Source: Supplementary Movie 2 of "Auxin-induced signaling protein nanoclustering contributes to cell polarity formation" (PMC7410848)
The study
The authors ask how the hormone auxin, membrane lipids, cell-surface proteins and cortical microtubules relate to the formation of polarised membrane regions in cotyledon pavement cells, the puzzle-piece-shaped epidermal cells of Arabidopsis thaliana.

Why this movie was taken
It is an example of the imaging and particle tracking used for flotillin1, which the authors use as a live marker for sterol-rich membrane domains. A pavement cell of a 2-3-day-old cotyledon carries flotillin1-mVenus (green); the paper's line uses the native promoter. No treatment is stated for this movie. TIRF microscopy images the outer (periclinal) cell surface. Single panel; 10 frames per second, 200 frames, printed clock 0.000 to 19.900 s. The lines are not fluorescence: they are software tracks (Imaris 'dragontail', described as showing 10 time points of track length), coloured by absolute time along the printed colour bar (violet to red). Scale bar 2 µm.

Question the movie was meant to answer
How is flotillin1-mVenus distributed at the cell surface, and how, if at all, do individual particles move over about 20 s?

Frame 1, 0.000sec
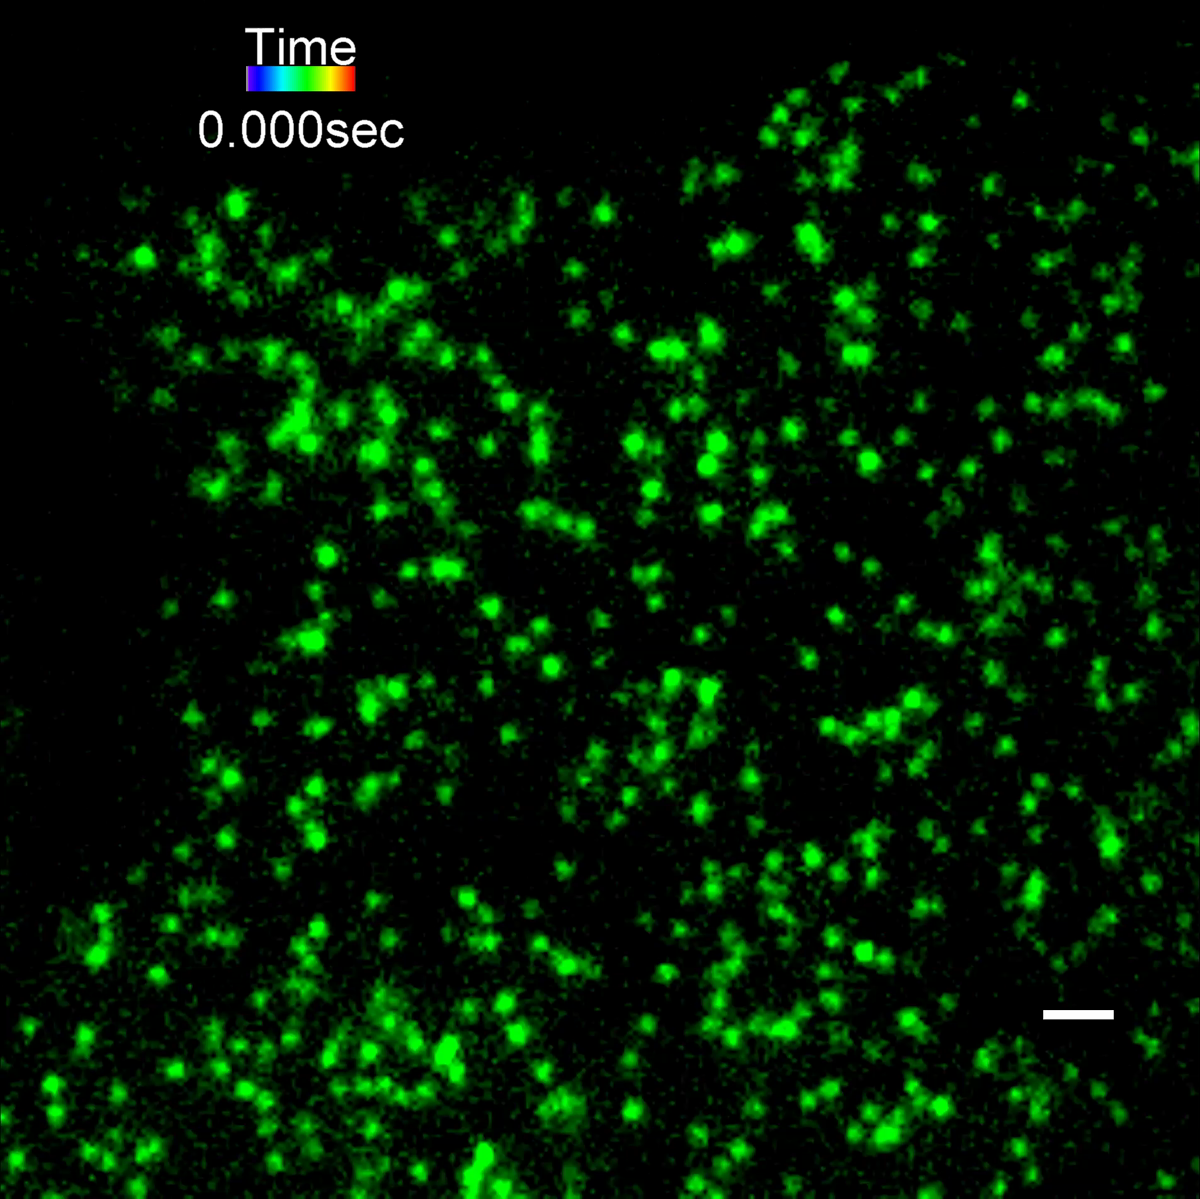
The outer plasma membrane of this cotyledon pavement cell carries flotillin1 in many discrete clusters rather than as an even coat. Flotillins are known to bind the membrane's inner face and self-assemble into oligomers, associating with sterol-rich domains. In Arabidopsis, flotillin1 has also been linked to a clathrin-independent route of endocytosis, so some spots could be endocytic sites or vesicles just beneath the membrane; TIRF lights only the first hundred or so nanometres and cannot easily separate these. In other plant work, the cell wall outside and the cortical cytoskeleton inside both restrict how far membrane proteins diffuse, and sterols add order to the lipids around them.

At the start, flotillin1-mVenus marks hundreds of spots, mostly about half a micrometre wide. That is near the optical limit, so the real domains may be smaller. Brighter spots probably hold more flotillin1 or several unresolved domains. Some clusters adjoin in short rows and patches, with sparse membrane between them; a cytoskeletal influence is possible, but no microtubules are labelled here. The empty margin probably marks where the curved surface leaves the illuminated layer. Tracking will now test whether these domains stay anchored, diffuse or travel directionally; one frame cannot tell.

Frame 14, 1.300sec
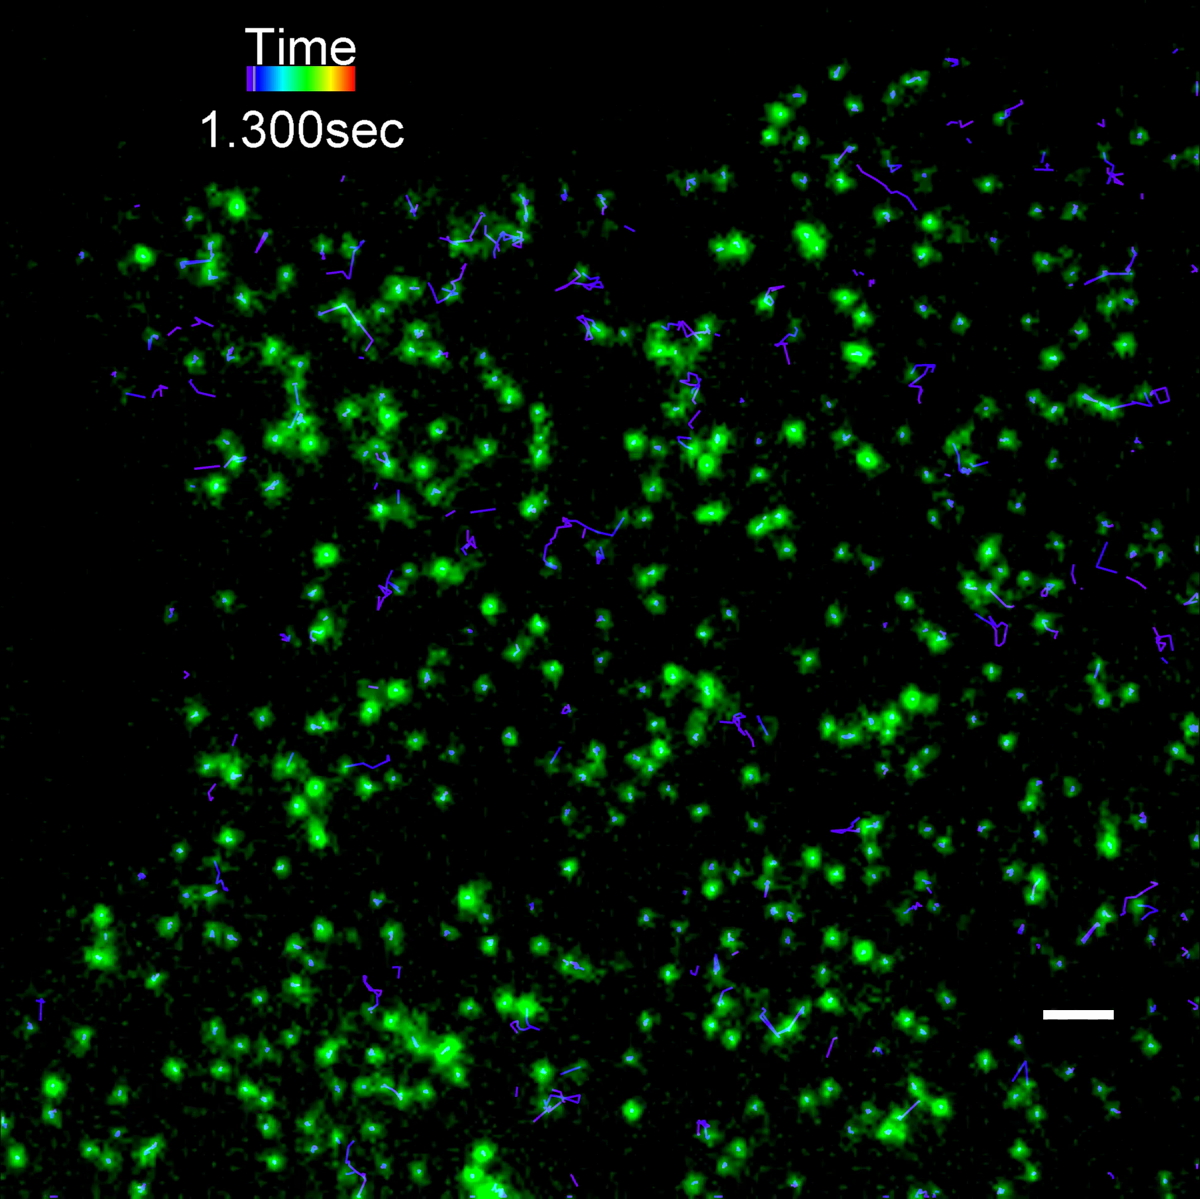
Most flotillin1 clusters are held in place, while a minority are truly mobile. After 1.3 s about four in five clusters still have a cluster within 0.35 µm of their starting point, far more than chance would give, and most tracks are mere points, so these domains are not freely diffusing at this timescale. Anchoring by the wall, the cortical cytoskeleton or their own large assemblies could explain this, but the movie does not separate these.

The longer tracks mostly zigzag, turn back and point in different directions, with no shared flow across the cell surface. One short row of three clusters rearranges within about half a second: its left end stays, one spot slips away a short distance and settles, and another leaves at about 0.8 s. That last spot covers about 1.5 µm by 1.2 s, with visible signal at the head of its track in successive frames, so it is not a linking error. Published Flot1 tracking finds a slow and a faster population, the faster near 0.08 µm²/s (PMC7084554), which would spread only about 0.4 µm in that time. A vesicle moving just under the membrane is therefore more likely than a diffusing domain, though no vesicle marker is present. Dim clusters may also leave by moving deeper, so loss here does not prove endocytosis.

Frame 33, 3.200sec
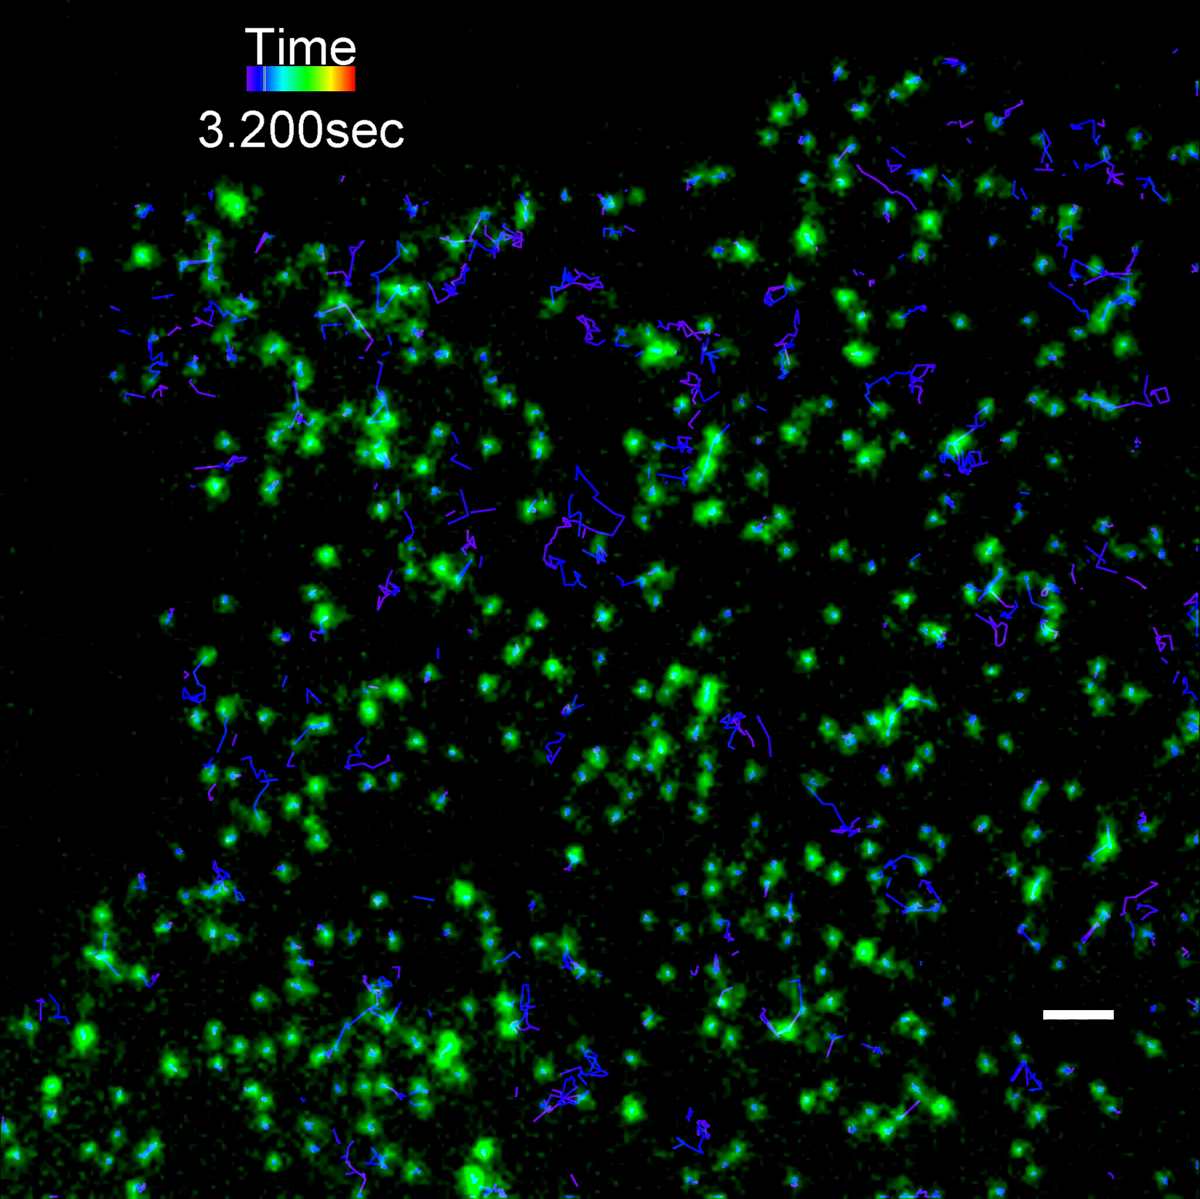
The flotillin1 population keeps its two behaviours: a stable majority, with mobile signal in the gaps between. After another 1.9 s, many isolated bright clusters sit where they were beside the same neighbours, and the curved row in the upper-left part of the cell is still recognisable. Stable positions need not mean fixed content: some crowded patches brighten, spread and dim within a second or less, and a patch in the lower-left part of the cell has lost much of its elongated form. Flotillin exchange, vesicles passing beneath, or small depth changes could each do this.

The spot that left the short row goes on to draw the longest track, looping back through a sparse area only about 3 µm across until it is close to where it began. A spot of variable brightness sits at the head of this track in most frames, faintest around 2.3 s, so the wandering is probably real and the object probably changes depth as it goes. Looping argues against steady transport along one straight filament; a vesicle confined in a pocket of thin cytoplasm, or switching between filaments, would fit. Early trails are still drawn well after 1 s, so the growing number of lines reflects accumulated history, not rising mobility.

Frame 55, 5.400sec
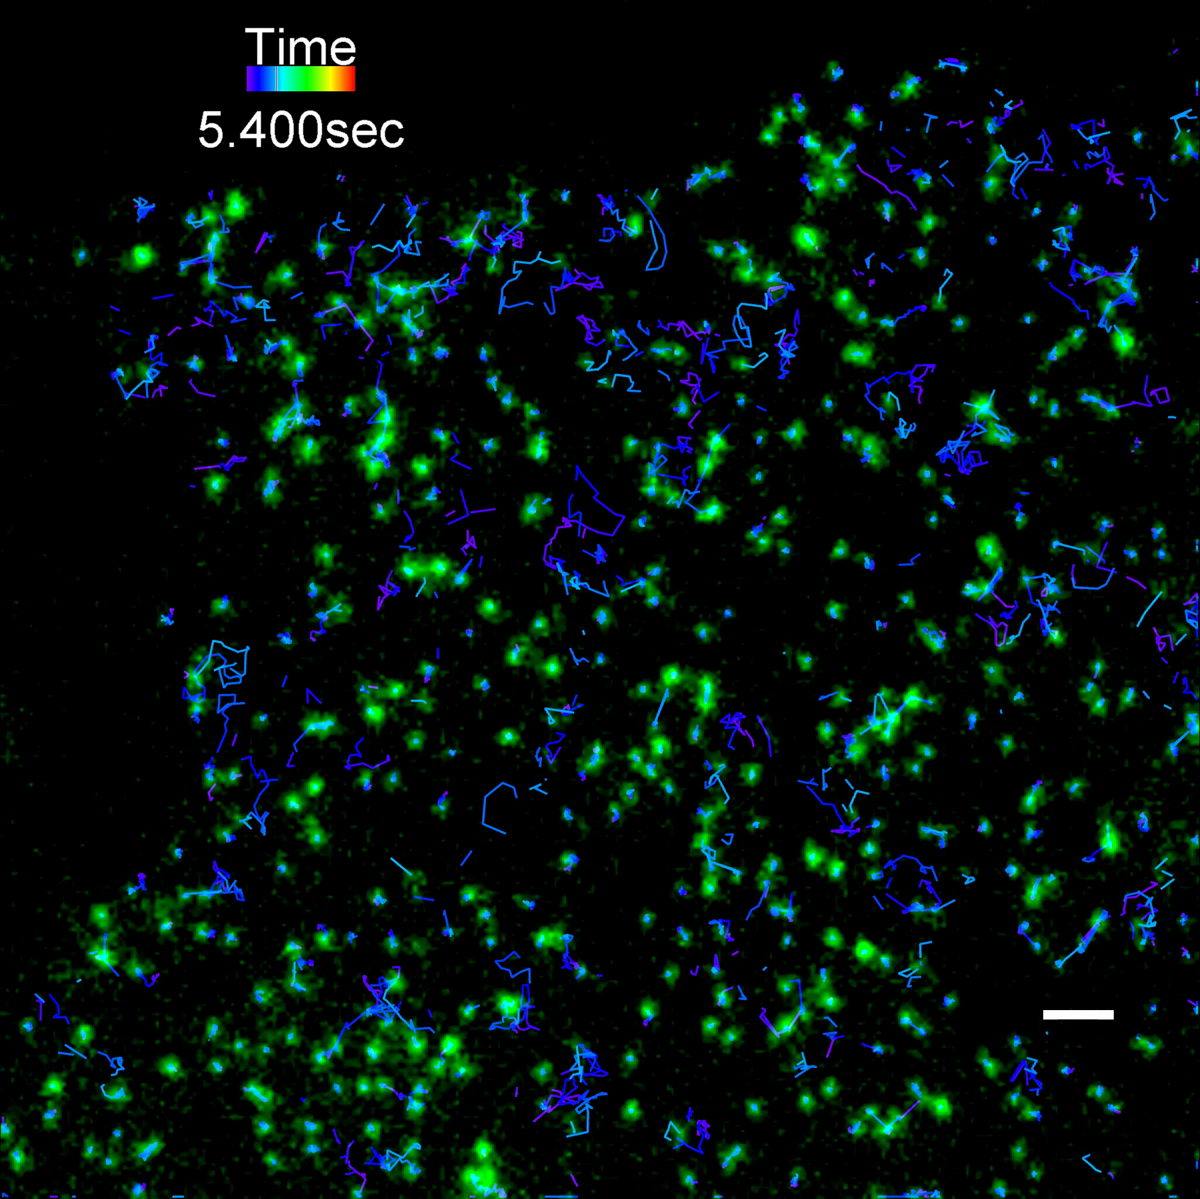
Flotillin1 now shows slow and fast movement side by side near the cell's upper margin, while most domains hold still. The diagonal chain in the upper-middle part of the cell and several isolated clusters keep position for another 2.2 s. Near the margin, one discrete spot runs about 2.2 µm along a smooth arc between 3.2 and 3.8 s, roughly 3.5 µm/s, turns, and runs back by about 4.7 s. The spot is visible at successive steps, so this is real travel. Speed, smoothness and reversal suit a vesicle carried by a motor just under the membrane better than a domain diffusing within it; probably it uses actin, but no filaments are labelled.

Beside it, a bright cluster creeps inward by about 1.2 µm in a zigzag between about 3.5 and 5.1 s, too slow for that kind of run and too far for an anchored domain. It may be a loosely tethered vesicle or a domain slipping between anchors.

Signal also changes without movement: one cluster beside the chain loses about half its signal in 0.7 s with no bright spot moving away, and elongated patches keep changing outline. Departure from the illuminated layer, or dispersal of flotillin1 into unresolved pieces, could explain this. Another mobile trace loops locally at the left margin, and still no common direction emerges.

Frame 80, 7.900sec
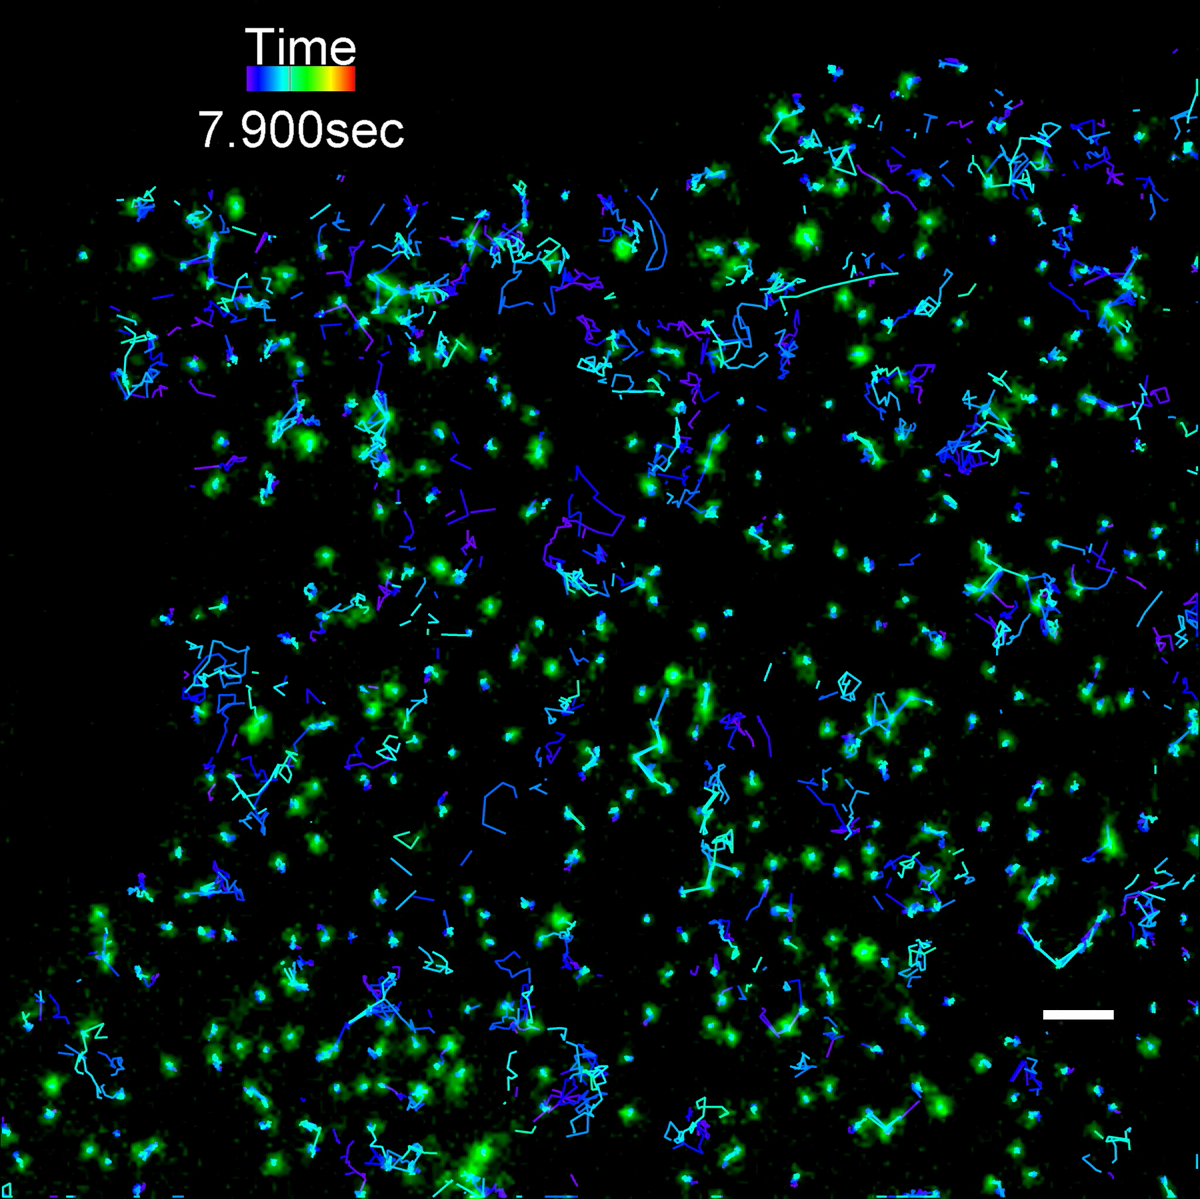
Most flotillin1 domains stay anchored, but one object crosses the cell surface at a speed that diffusion cannot explain. In the upper middle-right of the cell, a dim, elongated spot travels almost straight for about 3.4 µm between 6.9 and 7.4 s, advancing at a nearly constant rate of about 7 µm/s and passing a stationary cluster that stays in place. Its signal lies at the head of the line at every step and fades where the line ends, so the almost straight trace records real transport. A myosin-driven vesicle or organelle just beneath the membrane is the likeliest reading, but the speed is high: in other work streaming in Arabidopsis reaches about 4 µm/s (PMC4591342). No actin is labelled, so the motor remains a guess.

Near the left margin, a bright spot emerges at about 7.1 s and moves inward by about 1.2 µm by 7.9 s, much more slowly and less straight. This could be a vesicle arriving from deeper cytoplasm and then moving close to the membrane, or a released domain.

Zigzag tracks within the elongated upper-left patch largely retrace it, probably as its brightest point shifts among unresolved clusters. The diagonal chain still holds position.

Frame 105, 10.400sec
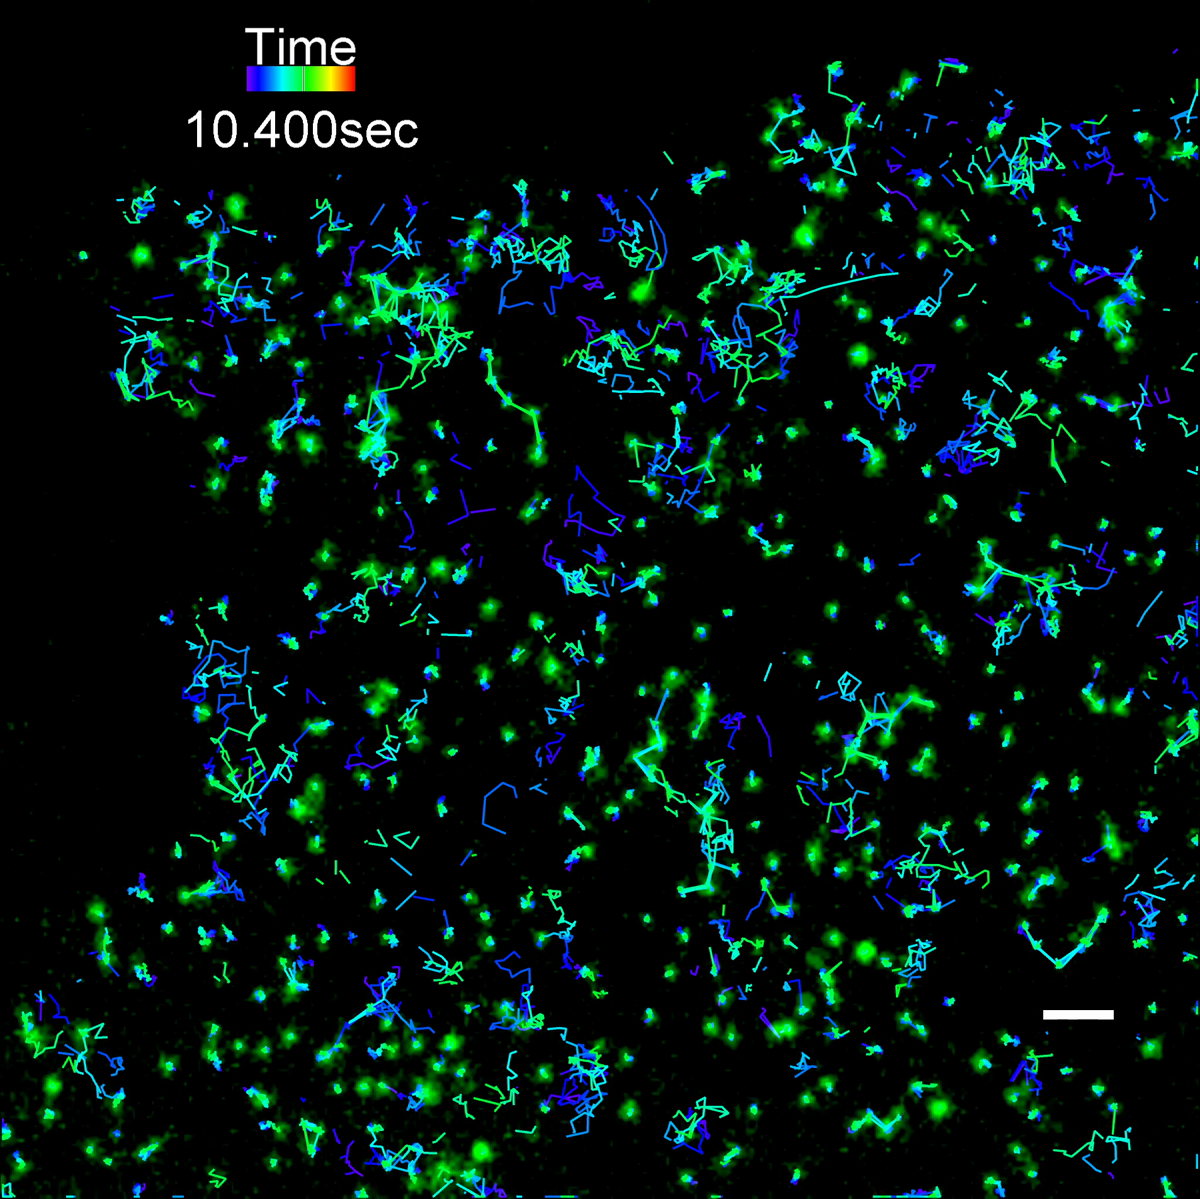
Flotillin1 clusters are mostly still anchored, and one striking track now shows how fixed domains can mimic travel. In the upper-middle part of the cell, about 2 µm of line appears along the diagonal chain in a single 0.1 s step at 9.9 s, extending shorter segments drawn earlier. The clusters were already there, stay where they were, and no signal travels between them, so the software has almost certainly linked neighbours. This makes long tracks through crowded regions weak evidence for transport.

Real movement is clear elsewhere. A bright cluster near the upper margin jitters within about half a micrometre of its place until about 9.4 s, then hops sideways by about 0.6 µm and from 9.7 s moves inward by about another 1 µm by 10.4 s. It stays a visible spot throughout, dimming briefly at 9.6 s, so it is one object moving rather than one spot fading beside another. A vesicle released from a tether, or a freed domain, could do this.

In the crowded patch beside the chain's upper end, a bright spot is not fixed either: it moves about 1.2 µm toward the chain between 8.7 and 9.4 s, then back by 10.2 s. Such a short to-and-fro path suits a tethered or caged vesicle, though neighbouring domains brightening in turn could resemble it.

